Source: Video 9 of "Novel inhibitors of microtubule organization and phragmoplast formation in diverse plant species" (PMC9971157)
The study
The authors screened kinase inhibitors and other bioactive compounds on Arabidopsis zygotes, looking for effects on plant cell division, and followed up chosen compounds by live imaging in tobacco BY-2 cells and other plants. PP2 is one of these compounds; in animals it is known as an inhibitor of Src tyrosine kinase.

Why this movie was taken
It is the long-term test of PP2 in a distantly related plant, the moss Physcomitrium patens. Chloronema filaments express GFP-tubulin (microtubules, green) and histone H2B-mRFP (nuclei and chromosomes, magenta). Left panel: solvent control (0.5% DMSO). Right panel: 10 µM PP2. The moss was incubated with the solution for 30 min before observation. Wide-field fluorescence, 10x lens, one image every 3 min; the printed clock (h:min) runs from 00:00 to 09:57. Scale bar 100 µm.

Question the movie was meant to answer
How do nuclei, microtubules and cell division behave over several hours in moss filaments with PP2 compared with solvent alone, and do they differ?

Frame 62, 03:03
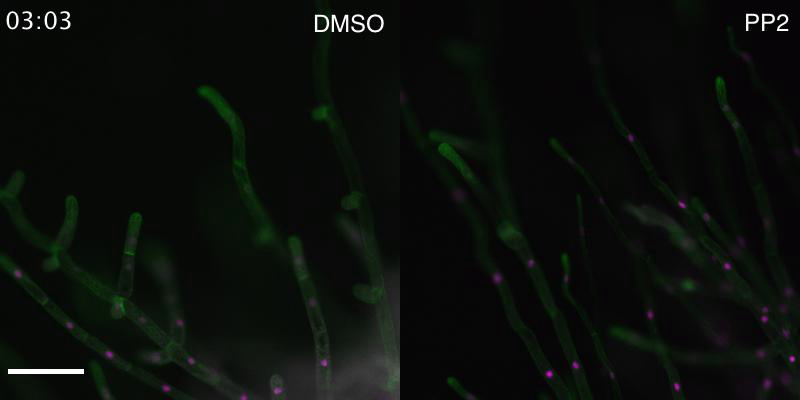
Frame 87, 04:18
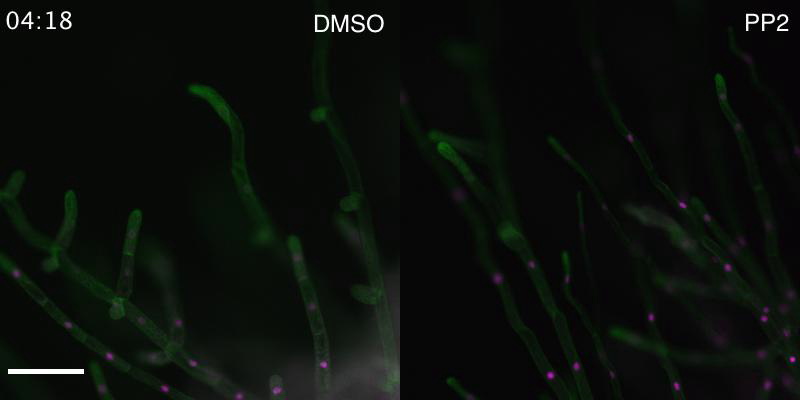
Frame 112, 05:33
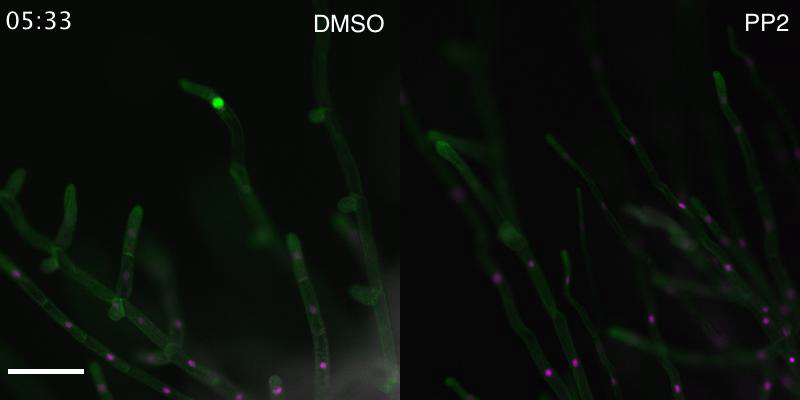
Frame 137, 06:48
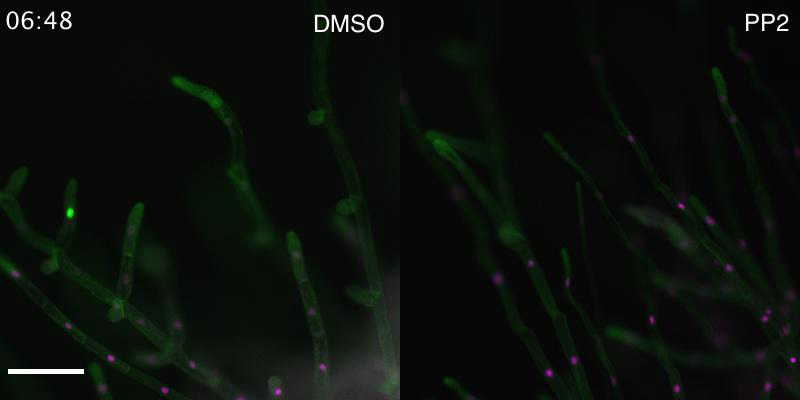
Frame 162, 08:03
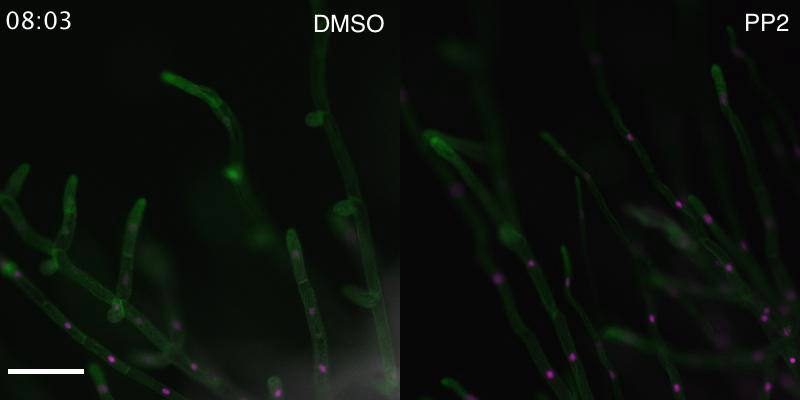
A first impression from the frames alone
Sister nuclei in failed PP2 divisions stay apart for about 3.4 h, then the basal one heads for the tip, with a similar delay in two cells. Seen: in the first cell the tubulin array is gone by about 02:39. The nuclei approach briefly near 03:03, part to about 43 µm and hold there. The basal nucleus turns tipward only near 06:00 and meets its sister by about 08:00. In the deeper cell the array clears near 03:40 and the basal nucleus turns back near 07:15. The delays are roughly 3 h 20 min and 3 h 35 min. Inference: loss of the wall alone would allow immediate mixing, so a cell-cycle or motor-activation timer, or slow loss of a partial barrier, may hold the nuclei apart. The basal nucleus may at first behave like a subapical nucleus and later obey tip-directed positioning. Two cells cannot establish a timer.

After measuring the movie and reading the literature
Sister nuclei reunite hours after failed moss division
In one sharply imaged moss tip cell whose division failed under the drug PP2, the two sister nuclei stayed tens of micrometres apart for about three and a half hours before the rear one travelled to the front one; two blurrier cells look similar, a fourth never does so, and the cause is untested.

The cause of the delay could not be tested: there is no membrane dye, cell-cycle marker or motor perturbation, and the other movies cannot supply one.

A moss tip cell normally builds a wall between its daughter nuclei. With PP2 the wall fails, and the first reader saw the sisters reunite only hours later, apparently after the same delay in two cells.

Late return is real in one sharp cell and probable in two others, so 3 of 4 PP2 cells, against 0 of 2 tracked solvent divisions. In the sharp cell the tubulin array is gone by about 02:36. The nuclei approach to 27 µm, part to 43-46 µm, and the rear one turns tipward at 06:00, meeting its sister near 08:00. In the deeper cell the array ends about 03:36 and the rear nucleus drifts from 07:12 and clearly travels from 07:51. A signal already present at the apical position makes its partner uncertain. A third cell holds two separated nuclei when imaging begins; its rear nucleus leaves at about 04:12-05:00 and joins near 06:15, but its division was not seen. A fourth divides in view and its nuclei are still 78 µm apart six hours later.

The equal delay is therefore not supported: 3.4 h, 3.6-4.25 h, at least 4.2 h, and over 6 h. This evidence is itself soft. The fourth cell may have built a wall: no control-like tubulin line was found, but a weak off-equator signal appears late (contrast 0.11).

I favour, at about even odds, nuclear positioning running on in an undivided cell, with the rear nucleus finally carried by tip-directed transport. Normal apical daughters move apically, basally and apically again. Two measurements speak against it. In the sharp cell the early re-approach is mostly the rear nucleus moving, not the apical one. And that rear nucleus stalls about 11 px from the old array, where control nuclei go on to 27-36 px. A barrier that slowly breaks down would fit the stall and remains open; a timer is less likely but not excluded.

The source paper prints the sharp cell in Fig S9C, separated at 03:00 and together at 08:51, and reports binucleate cells and later fusion. Moss kinetochore work already used nuclei moving unrestrained by a plate as the sign of failed cytokinesis. What is left as new is small: how long the wait is, that the rear nucleus does the travelling, and that timing varies between cells.

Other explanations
(a) Partial plate or other barrier that slowly breaks down, about 25%. For: cell 3 ends like a divided control (78 µm, apical nucleus turns back near the division site, 0.11 contrast late); cell 1's early stall. Against: no clear plate line in cells 1-3 where three controls show one. Needs a membrane dye. (b) Cell-cycle or motor-activation timer, about 15%. For: cells 1 and 2 can be read as 3.4 and 3.6 h. Against: cell 2's knee gives 4.25 h, cell 4 at least 4.2-5 h, cell 3 over 6 h; but this counter-evidence is weak, because cell 3 may be walled and cell 4's division was not seen. (c) Artefact of overlap, focus or drift, about 10% for the pattern as a whole; low for cell 1, whose nuclei travel along one sharp filament, but real for cells 2 and 4, deep among crossing filaments.

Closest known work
PMC9971157 (opened, source) is nearest: same event, same cell in Fig S9C; what is left is the timing, the moving nucleus and the cell-to-cell spread. PMC6433463 (opened passages): moss kinetochore RNAi; cytokinesis failure was concluded 'when the nucleus moved without restraint of the cell plate', and multinucleate cells can re-enter mitosis. Same: free nuclear movement after plate failure; differs: cause, and no delay to reunion in the passages read. PMC7987345 (opened passages): normal apical-basal-apical nuclear phases, citing Yamada and Goshima 2018; no reunion of sisters in the passages read. The original moss kinesin positioning papers were not returned by the searches and not read.

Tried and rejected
Equal delay in two cells: not supported, since cell 2 gives 3.6 or 4.25 h by definition used, and cells 3 and 4 do not match (with the caveats given). My own earlier claim that cell 1's re-approach is the apical nucleus's basal phase: dropped, the tracks show mostly the rear nucleus moving. A first line through cell 2 missed its axis and was redrawn. Automatic plate detection picked up off-equator signal near nuclei in cells 1 and 3. An automatic 'first fall' measure for cell 1 caught the early re-approach (frame 61) rather than the final return. True fusion cannot be told from overlap at 10x. A fitted knee also appears in controls and in cell 3, but there it marks slowing, not return. Tip growth was not measured.

